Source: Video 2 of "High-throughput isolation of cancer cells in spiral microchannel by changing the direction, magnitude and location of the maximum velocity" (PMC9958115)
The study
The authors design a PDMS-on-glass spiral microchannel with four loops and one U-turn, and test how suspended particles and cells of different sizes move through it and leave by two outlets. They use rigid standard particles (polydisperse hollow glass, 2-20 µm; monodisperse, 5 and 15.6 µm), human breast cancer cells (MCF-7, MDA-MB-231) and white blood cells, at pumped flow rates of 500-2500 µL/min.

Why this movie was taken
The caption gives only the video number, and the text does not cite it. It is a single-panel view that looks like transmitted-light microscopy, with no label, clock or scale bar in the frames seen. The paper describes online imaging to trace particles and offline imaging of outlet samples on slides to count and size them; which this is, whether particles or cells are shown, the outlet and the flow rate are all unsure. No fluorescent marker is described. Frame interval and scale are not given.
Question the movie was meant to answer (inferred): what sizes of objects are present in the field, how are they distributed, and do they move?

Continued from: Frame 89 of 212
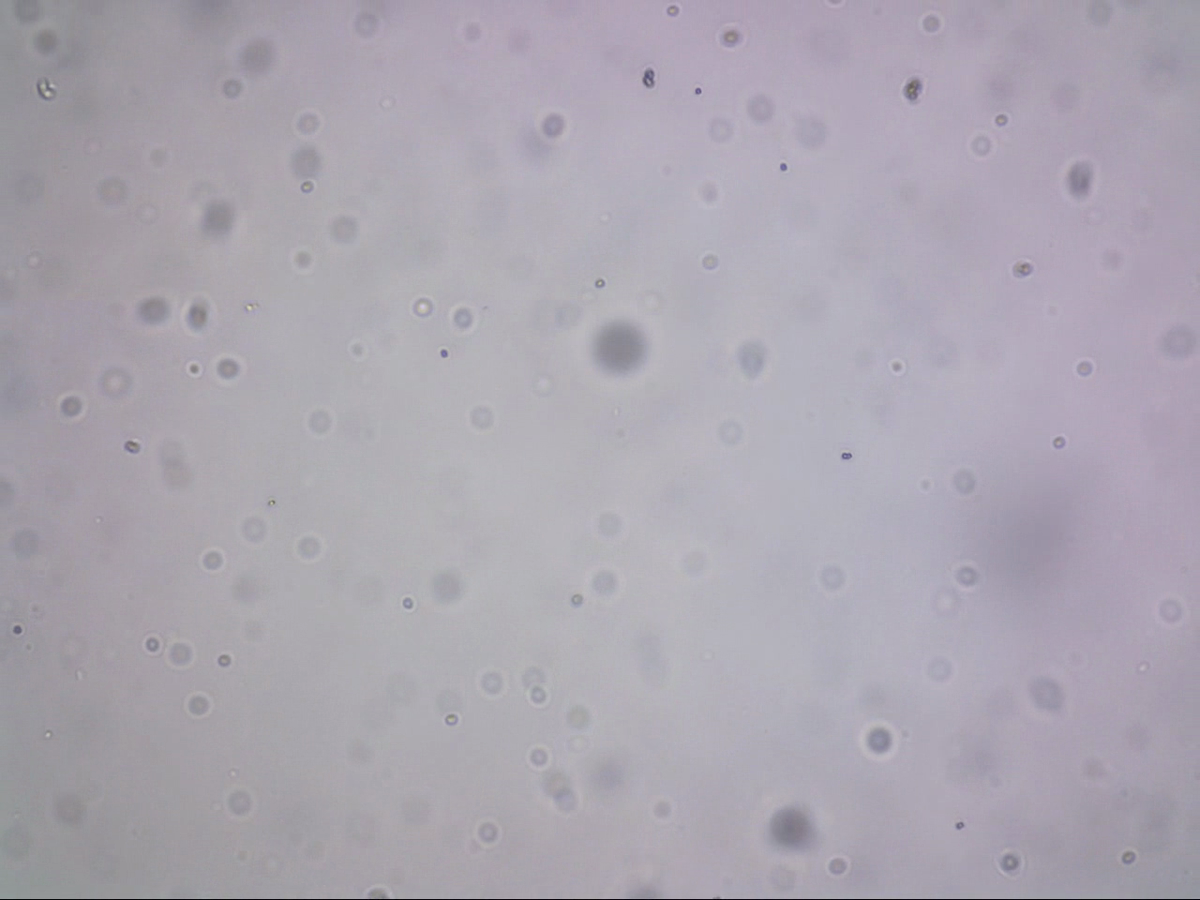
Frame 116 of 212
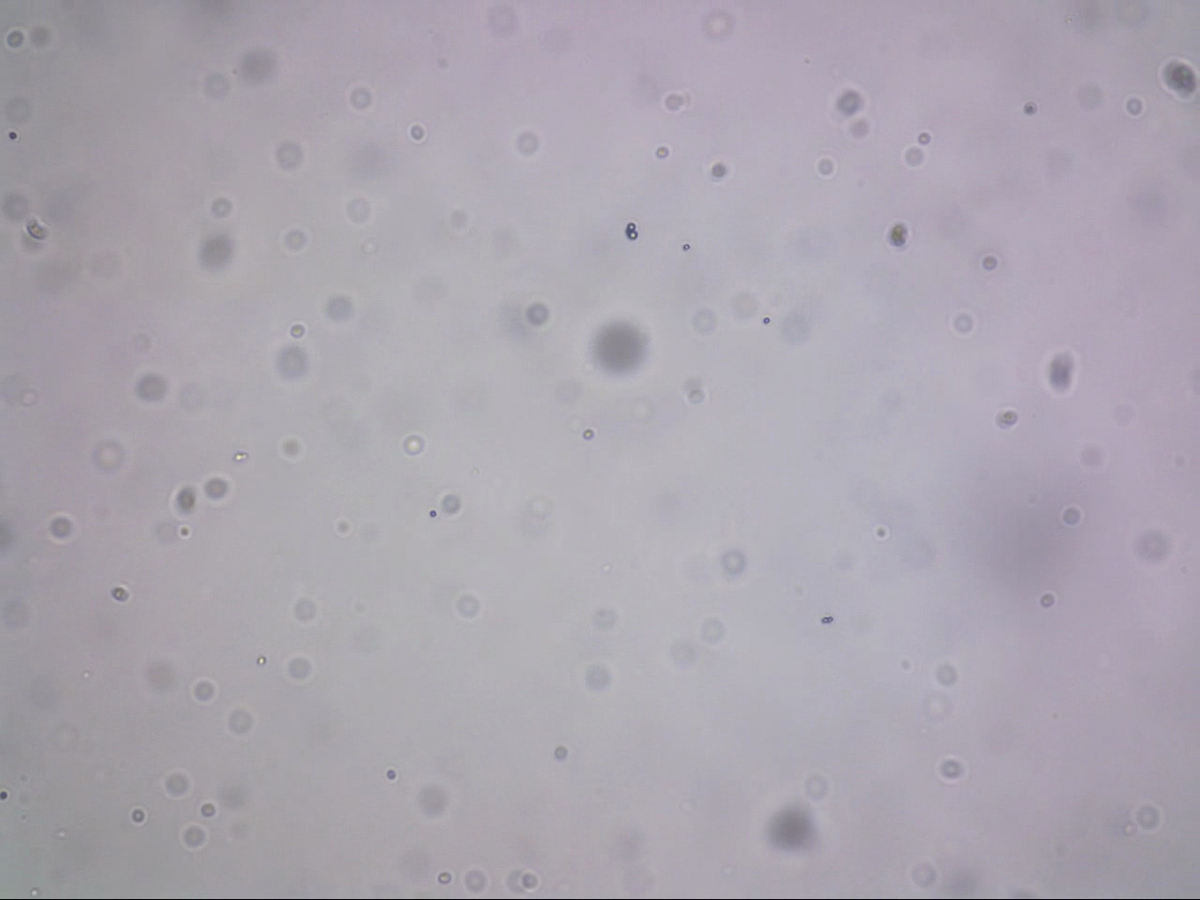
The flow still carries the suspension one way at a nearly even pace, and its shear now shows how an overlap can imitate cell structure. Near the upstream side, a soft, deeper body catches up with a sharp ring, lies over it so that the two briefly resemble one cell with a nucleus, then moves ahead. It travels about 40% farther, so these are separate bodies at different depths. A dark body nearby likewise overtakes a slower ring, while the most blurred upstream bodies barely advance.

Doublets hold together as they are carried. A dark lobed body turns to show two main round subunits with bright centres, which fits adhering spheres or rounded cells but does not tell them apart.

A larger, grainy, oval body enters upstream and roughly keeps pace with the sharp singles. It is more compact than the earlier clump, so it is possibly one large cell or a tight aggregate. Large and small bodies remain mixed, with no focused band.

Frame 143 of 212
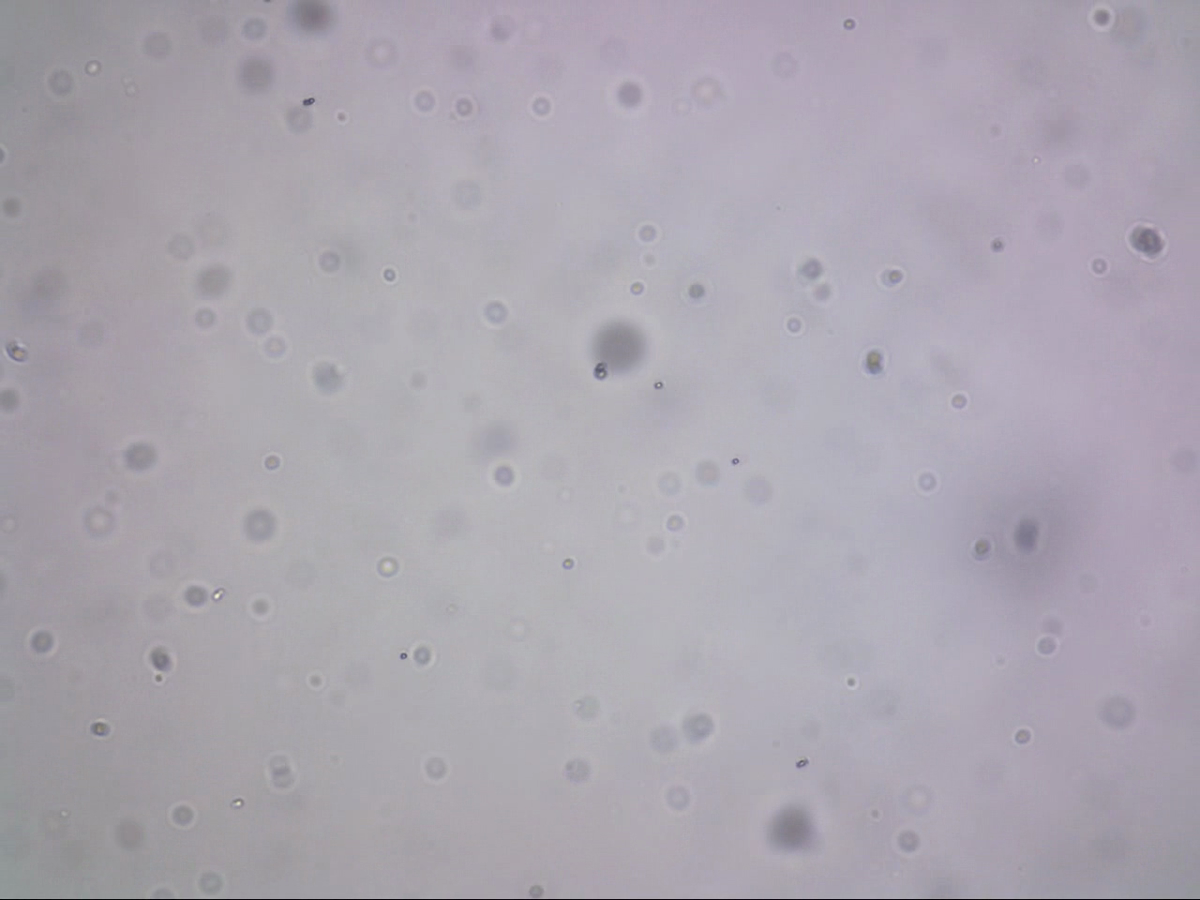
The flow carries the suspension one way for most of this interval, quickening by about a fifth, then abruptly runs backward in the last frame. Every brisk body I can follow jumps back upstream by roughly one to three frames' worth of travel. Large and small bodies reverse together, the slowest go back least, and the two fixed blurs do not shift. That pattern excludes adhesion, settling or a stage movement and points to the shared liquid reversing, perhaps because a pressure, tube or coverslip was disturbed; repeated frames could not produce it.

Before that, the grainy oval body travels about an eighth farther than the typical sharp single. A much smaller ring beside it moves almost as far, so depth or position in the flow, not size, probably sets this speed. The oval stays compact, but I cannot tell whether it is one cell or an aggregate.

A sharp body moves onto a slower ring, creating another false "nucleus". A doublet crosses the fixed central blur intact, without visibly sticking or displacing it. Sizes remain mixed.

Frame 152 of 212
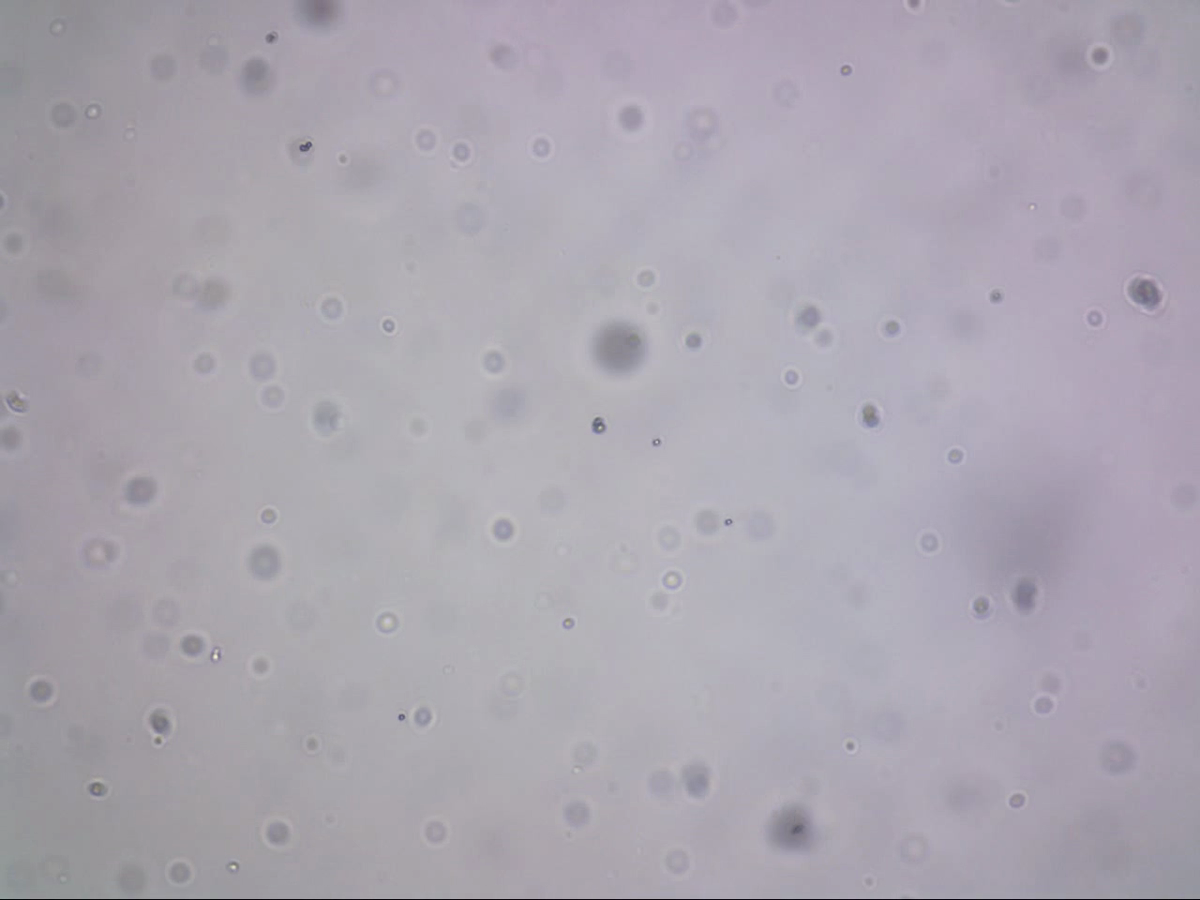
The liquid stops running backward and sets off downstream again, nearly doubling its speed between the first forward steps and the end, when it is about a third faster than just before the reversal. Large and small bodies turn round and speed up together, and slow bodies stay proportionately slow, so a shared change in what drives the liquid explains this better than adhesion or settling.

Bodies near the upstream edge gain about a seventh less ground than those downstream, with little sideways convergence. They were still moving back in the first step when those downstream had already stopped; the camera probably records the field line by line, so this need not be a real difference in flow. Once all are moving forward they differ by a tenth or less. The grainy oval keeps pace with sharp singles at its own level.

The doublet leaves the fixed central blur intact, and another sharp body now lies over the lower one, making a false "nucleus". A rod-like pair swings round toward the flow direction, consistent with tumbling. The sizes remain unsorted.

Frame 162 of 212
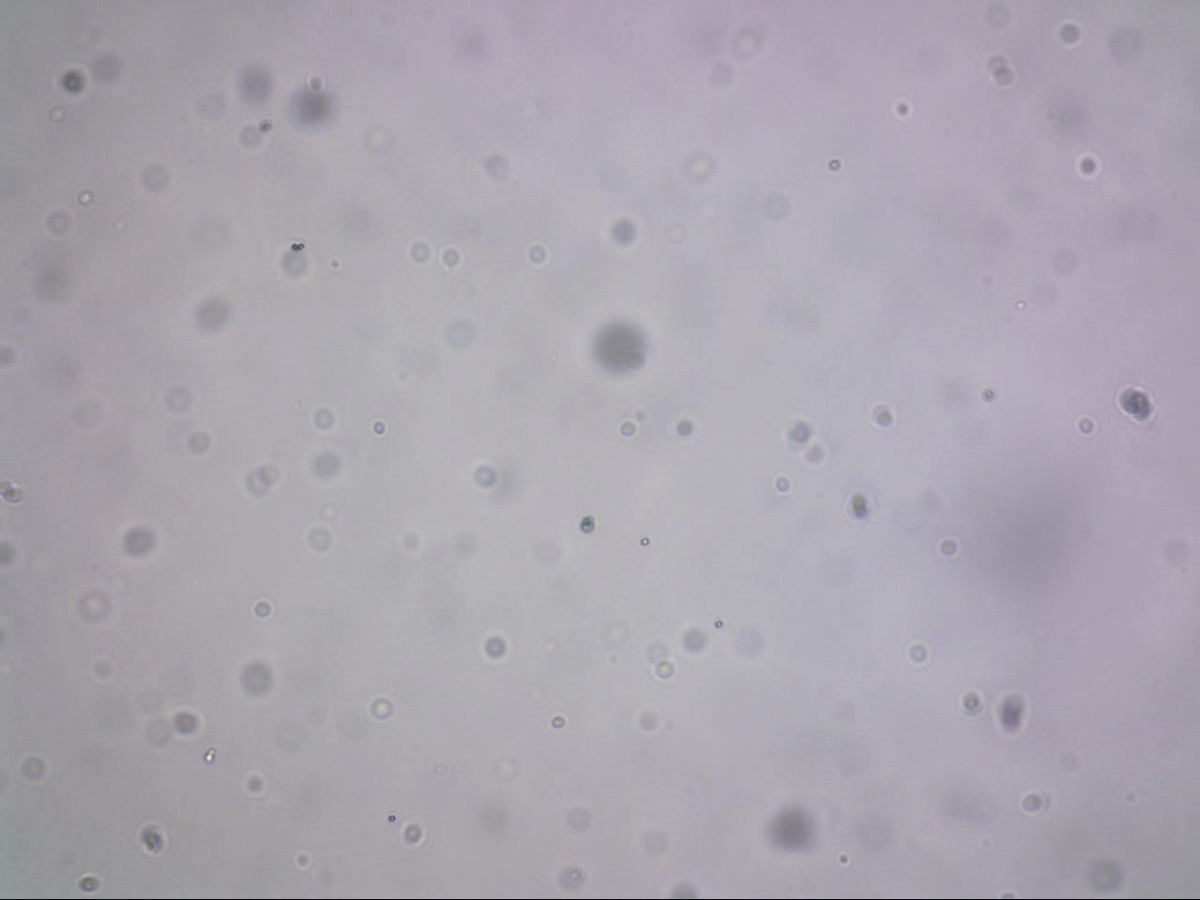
The liquid does not just recover from its reversal: it goes on accelerating by about an eighth, until the suspension travels roughly one and a half times as fast as before the reversal and nearly twice as fast as early in the movie. Whatever drives the flow has therefore probably become stronger, which slow evaporation alone would not easily explain. Sharp singles near the upstream and downstream edges travel within about a tenth of each other, so the whole field shares the change.

Shear through the depth remains. At the upstream edge, two dark blurred bodies lie side by side: one barely moves, while the newcomer covers nearly the same distance as the sharp singles. Strong blur therefore does not by itself mean slow, surface-bound liquid, as I had suggested; the two probably lie on opposite sides of focus.

A dark doublet that resembled a nucleus inside a pale ring is left behind as the ring slides ahead, while the doublet turns crosswise intact. Likewise, the "nucleus" over the lower fixed blur drifts off. The oval body stays compact, and sizes remain mixed.

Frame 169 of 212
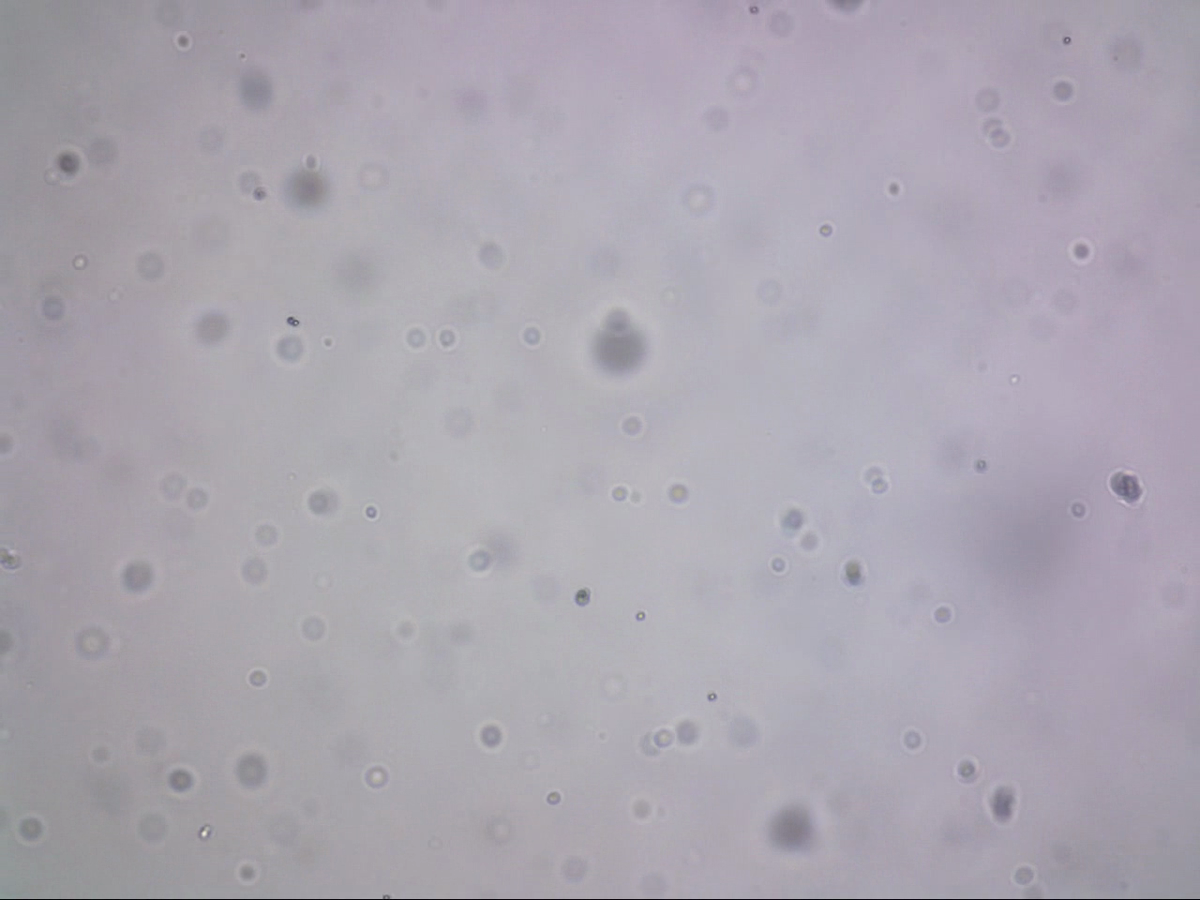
The liquid keeps carrying the suspension at its new, faster pace, with no further reversal, and shear through its depth undoes several apparent contacts. Two overlapping rings on the left separate because one travels about half as far again as the other. A soft ring touching a sharp one in the lower centre slides past it, and the two dark upstream blurs that lay side by side part, one barely moving. None was a lasting attachment.

The central fixed blur now seems to carry a bud, but this is a soft body drifting onto it from upstream, probably another overlap and not a dividing cell or new doublet.

The large bright-rimmed, grainy body outpaces the smallest sharp singles by about a tenth, yet a much smaller ring beside it covers the same distance. This again favours depth over size as the cause. As the body comes into sharper focus, its interior begins to break up into rounded, bright-centred subunits, which favours a tight aggregate over one granular cell. Sizes remain mixed.

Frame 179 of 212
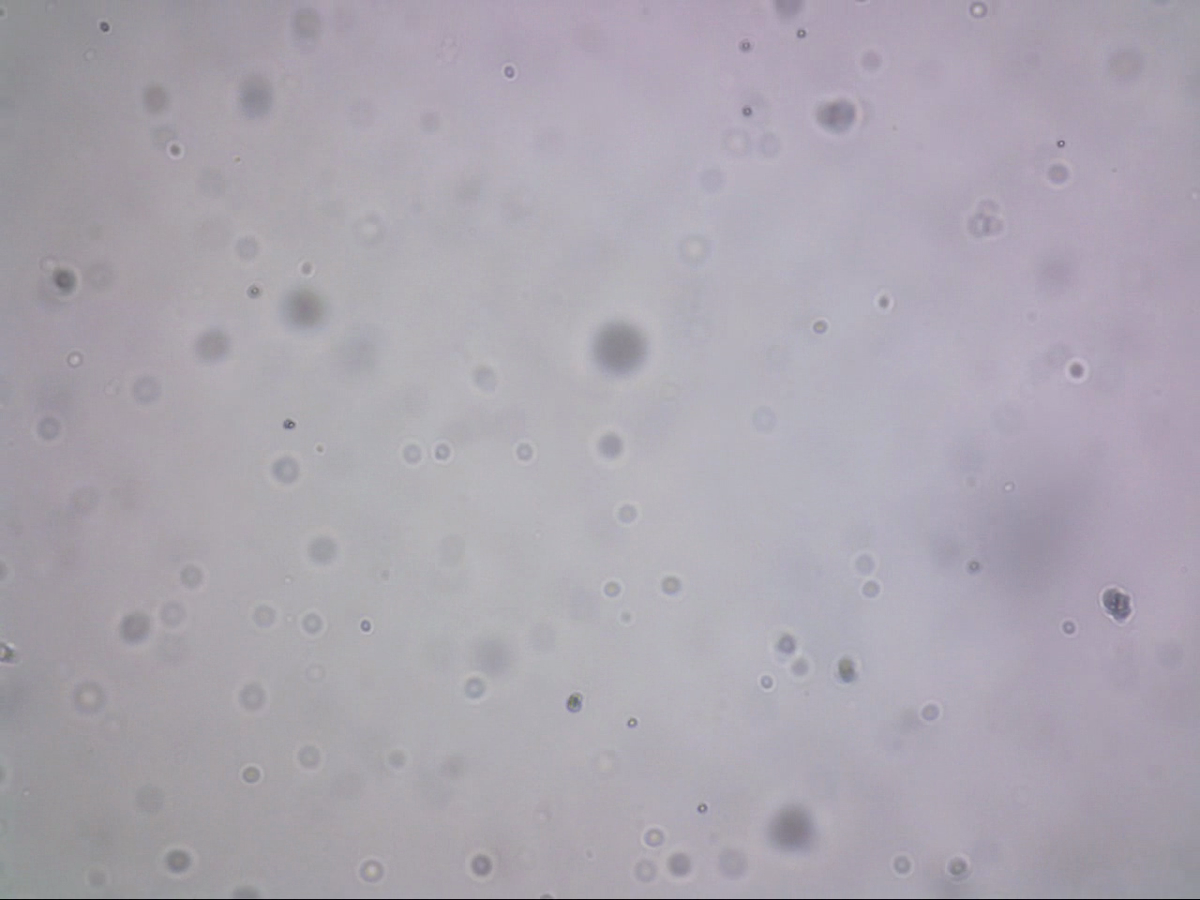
The liquid still carries the suspension one way at a steady pace, and its shear now confirms that the central "bud" was not attached. That soft body crosses the fixed blur and emerges downstream of it, while the blur stays put. On the left, an apparent single separates into a ring and a softer body that covers only about two-fifths of the ring's distance. This resembles division, but their unequal speeds fit two bodies at different depths. A neighbouring pair likewise changes order as one passes the other, whereas the small dark doublet stays joined and is probably truly adherent.

A second large, oval, bright-rimmed body enters from upstream as a dark elongated one leaves downstream, so large bodies keep passing through. Both the newcomer and the grainy body travel about as far as many small singles. The grainy body, sharper still, now shows several packed, rounded subunits and is more likely an aggregate than a large cell; whether its subunits are beads or cells is unresolved. The newcomer is too blurred to judge. Sizes remain mixed.

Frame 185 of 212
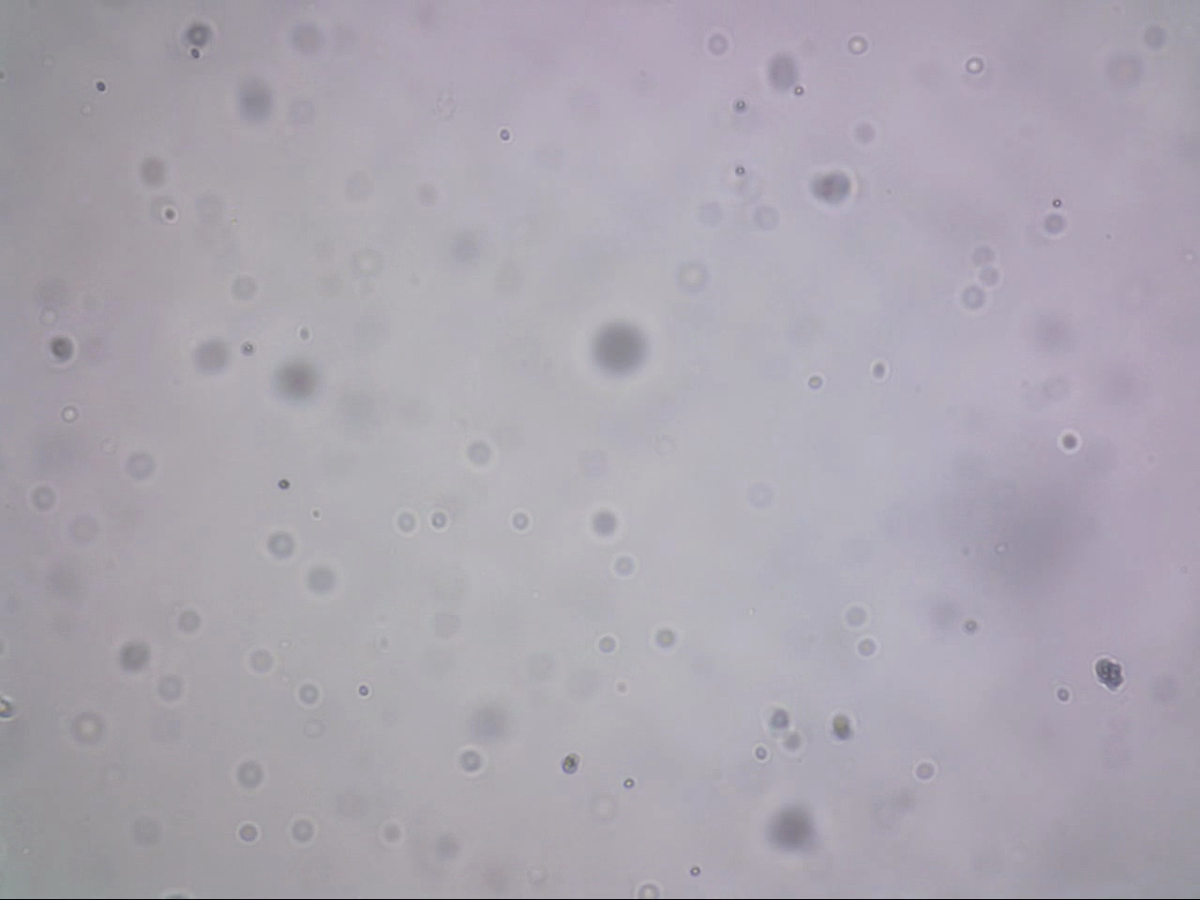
The liquid carries the suspension at an even pace, and its shear now takes apart what looked like a three-lobed aggregate on the right. Its three rings spread into a staggered line because one travels about half as far again as the slowest. They were therefore probably separate bodies at different depths, not adherent cells or a clump broken by this gentle flow. By contrast, two bodies in the lower centre keep their spacing, which fits adhesion but also simply sharing one layer.

On the left, two dark blurs of similar apparent width show how little size says about speed: one covers more than the sharp singles' distance, the other only about a sixth of it. A pale ring also passes a slower dark body without dragging it.

The large grainy body is now sharp enough to show a lobed edge and many packed subunits, so it is an aggregate and not one large cell. It and the second large oval travel slightly farther than the smallest singles but no faster than many rings. Another large, blurred body comes fully into view from upstream, and sizes remain mixed.

